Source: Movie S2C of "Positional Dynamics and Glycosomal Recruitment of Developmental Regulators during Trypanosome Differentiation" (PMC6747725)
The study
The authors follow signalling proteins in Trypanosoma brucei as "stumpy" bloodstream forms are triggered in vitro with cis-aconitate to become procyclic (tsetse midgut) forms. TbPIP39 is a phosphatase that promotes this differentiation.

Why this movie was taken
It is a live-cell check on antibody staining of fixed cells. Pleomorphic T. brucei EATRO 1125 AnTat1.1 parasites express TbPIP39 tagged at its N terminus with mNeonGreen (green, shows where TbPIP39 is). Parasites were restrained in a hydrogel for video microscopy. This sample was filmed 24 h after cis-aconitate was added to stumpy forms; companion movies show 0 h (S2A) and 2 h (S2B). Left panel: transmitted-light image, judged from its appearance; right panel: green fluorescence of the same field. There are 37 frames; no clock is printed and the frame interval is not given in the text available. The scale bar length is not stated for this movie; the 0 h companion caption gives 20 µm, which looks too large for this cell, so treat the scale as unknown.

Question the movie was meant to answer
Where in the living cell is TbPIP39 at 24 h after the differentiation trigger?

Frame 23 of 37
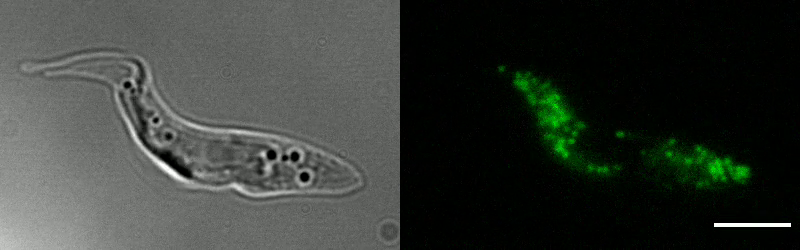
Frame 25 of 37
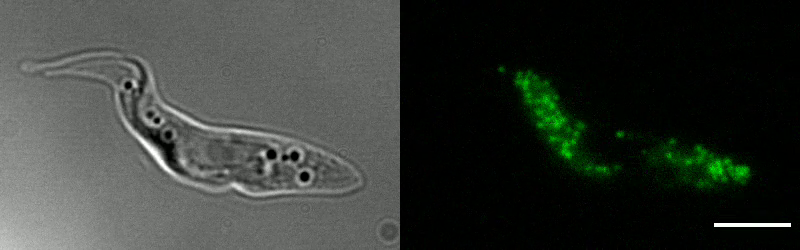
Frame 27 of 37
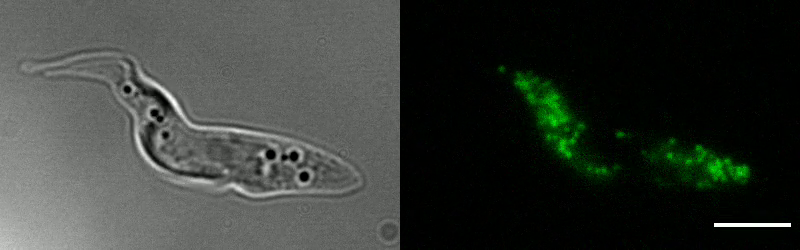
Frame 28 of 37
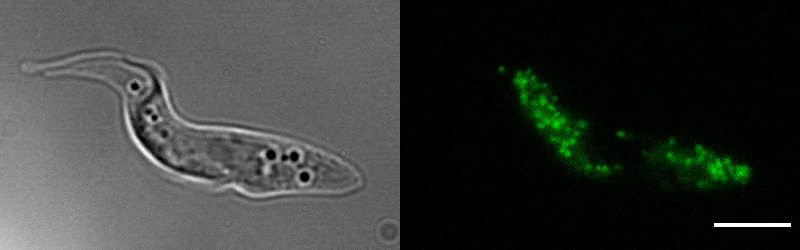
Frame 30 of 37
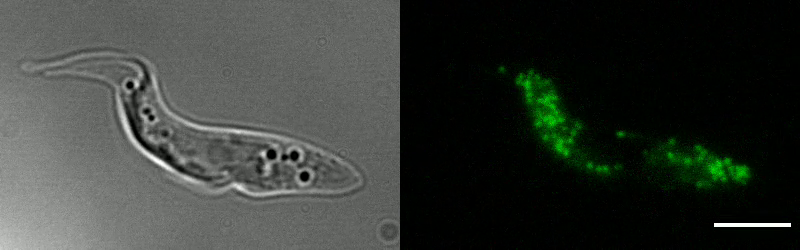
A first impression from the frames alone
The body bend steps smoothly forward, from the mid-body toward the anterior tip, before each S-shape. Seen: in frames 20 to 27 the thick dark patch starts on the outer edge beside mid-body. It moves forward in small steps (21, 22, 23, 24), becomes a kink behind the paired granules (25, 26), then crosses the body as the S forms (27). Frames 32 to 35 repeat this, and 16 to 18 show its last part. The notes treated direction as unreadable, but the apparent order is consistently rearward to forward. Established: the usual trypanosome forward-swimming beat runs from flagellar tip to base, while base-to-tip waves accompany reversals. Inference: either a fast tip-to-base beat is sampled just off a whole number of cycles and looks reversed, or this restrained cell is really beating base-to-tip. If it is aliasing, the smooth progression needs a very regular beat. Note that frames 1 to 6 stay near one phase and then jump to the S at 7, so the regularity is not perfect.

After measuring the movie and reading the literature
Gel-held trypanosome's body wave appears to run forward
In frame order, a bend in one gel-trapped trypanosome moves from mid-body toward the front in 3 of 4 beats, but the movie's timing is too uncertain to tell a real reversed beat from a strobe illusion.

The test that would decide this finding cannot be run: the movie has no usable frame interval. What follows separates the order seen from its cause.

A trypanosome normally sends waves from its flagellar tip, at the front, back toward the base. It can reverse, particularly when trapped. The first reader saw the bend of this gel-held 24 h cell travel forward and offered two readings, real reversal or a strobe effect.

The order is there. Along the outer margin the bend moves forward in 3 of 4 passes: frames 16-19, 24-28 and 33-36, at about 14-27 px per frame. For frames 20-35 the direction score is 4.95 against a shuffled SD of 1.4. The fourth pass, frames 5-9, shows no approach from the rear; frames 1-12 give no direction, frames 1-5 hold one shape, and frames 12-14 step backward. Rear and extreme tip are almost still.

The cause is untested. The supplement states '100 fps (100 ms resolution)', two different rates. At 100 frames per second this is an 11 Hz base-to-tip beat; at 10 frames per second an ordinary 15-20 Hz beat would be aliased. A simulated tip-to-base wave at 0.89 cycles per frame gives the same forward score. Successive frames are no more alike than frames nine apart. The fluorescence panel cycles at about 0.45 per frame in its later part, after a slow drift in frames 8-13, so it is not synchronous with the left panel and does not settle the sign.

Published work makes reversal plausible. All 28 tumbling procyclic cells in PMC6737910 beat in reverse, 75% of them from mid-flagellum to tip with the rear locked, and confinement sustains reversal in PMC3499580. Against it, both 0 h cells in this paper run tip-to-base, one clearly and one weakly; the 2 h cell gives no readable direction. I put reversal at 45%, strobing at 43%, mixed beats at 10%: nearly a tie.

The source passages, Text S1 and Fig. S1 report no wave direction. Either reading is ordinary, since reversed beating is established and strobing is an imaging effect. What could be new is one differentiating cell in hydrogel, with direction unproven. Original timestamps, or filming at 200 Hz or more, would settle it. Low interest.

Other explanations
1. Strobe reversal of an ordinary tip-to-base beat, about 43%, close to a tie. For: the stated rate '100 fps (100 ms resolution)' contradicts itself, and at 100 ms a 15-20 Hz beat is aliased; a simulated tip-to-base wave (130 px) at 0.6, 0.89 or 1.89 cycles/frame scores +4.5 to +4.9 forward; lag 1 no more alike than lag 9; true rate drifting from about 1.0 to 0.89 would explain the stall and the later forward waves; 0 h cells run tip-to-base. Against: the beat must then stay steady to a few per cent through frames 7-35. The simulation shows this can happen, not that it did.
2. Mixed or superposed tip-to-base and base-to-tip beats, about 10%. For: front component at twice the mid-body rate, backward frames 12-14; such superposition is described in PMC3499580. Against: three clean forward passes.
3. Noise, drift, focus or spliced frames, about 2%. Against: shuffle tests, near-still rear and background, no duplicated frames.

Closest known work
Nearest: PMC6737910 (opened): tumbling procyclic T. brucei, 28 of 28 reversed, 75% with waves from mid-flagellum to tip and a locked proximal half, about 5 Hz, filmed at 200 Hz. Same: bent body, still rear, moving front, mid-to-tip order. Differs: free culture forms, direction properly resolved. Left as new: at most one differentiating cell in a PEG hydrogel, direction unproven.
PMC3499580 (opened): narrow pillars, collagen or methylcellulose sustain base-to-tip beating, 13.1 Hz against 18.3 Hz forward; 200 fps called sufficient.
PMC4752354 (opened): base-to-tip beats in all species studied, about 5 Hz in one T. brucei cell.
PMC5570225 (opened): a confined procyclic cell in the fly reverses its beat.
PMC5540225 (opened): a PEG hydrogel for live trypanosomes; passages read give no beat direction.
PMC9536576 (abstract only): LC2 and wave direction.

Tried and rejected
Fluorescence as an independent direction check: +0.45 reads forward but its alias 0.55 reads backward, so it settles nothing. Exposure time from granule shape: axis widths did not exceed a rear granule's, but the granules differ in size, so exposure is unknown; an earlier inference that exposures were short is dropped. SVD phase: not a clean ring, so single steps are weak evidence. Folding: transmitted frames 20-37 smoothest at 1/9 cycle (0.67 against 1.33 in natural order), fluorescence at 4/9 (0.74); sign not revealed. Crest fit for frames 24-28 in a check caught the tip hook in frame 24; redone in a check. S2B direction: null and poorly traced. No metadata files in the sandbox.

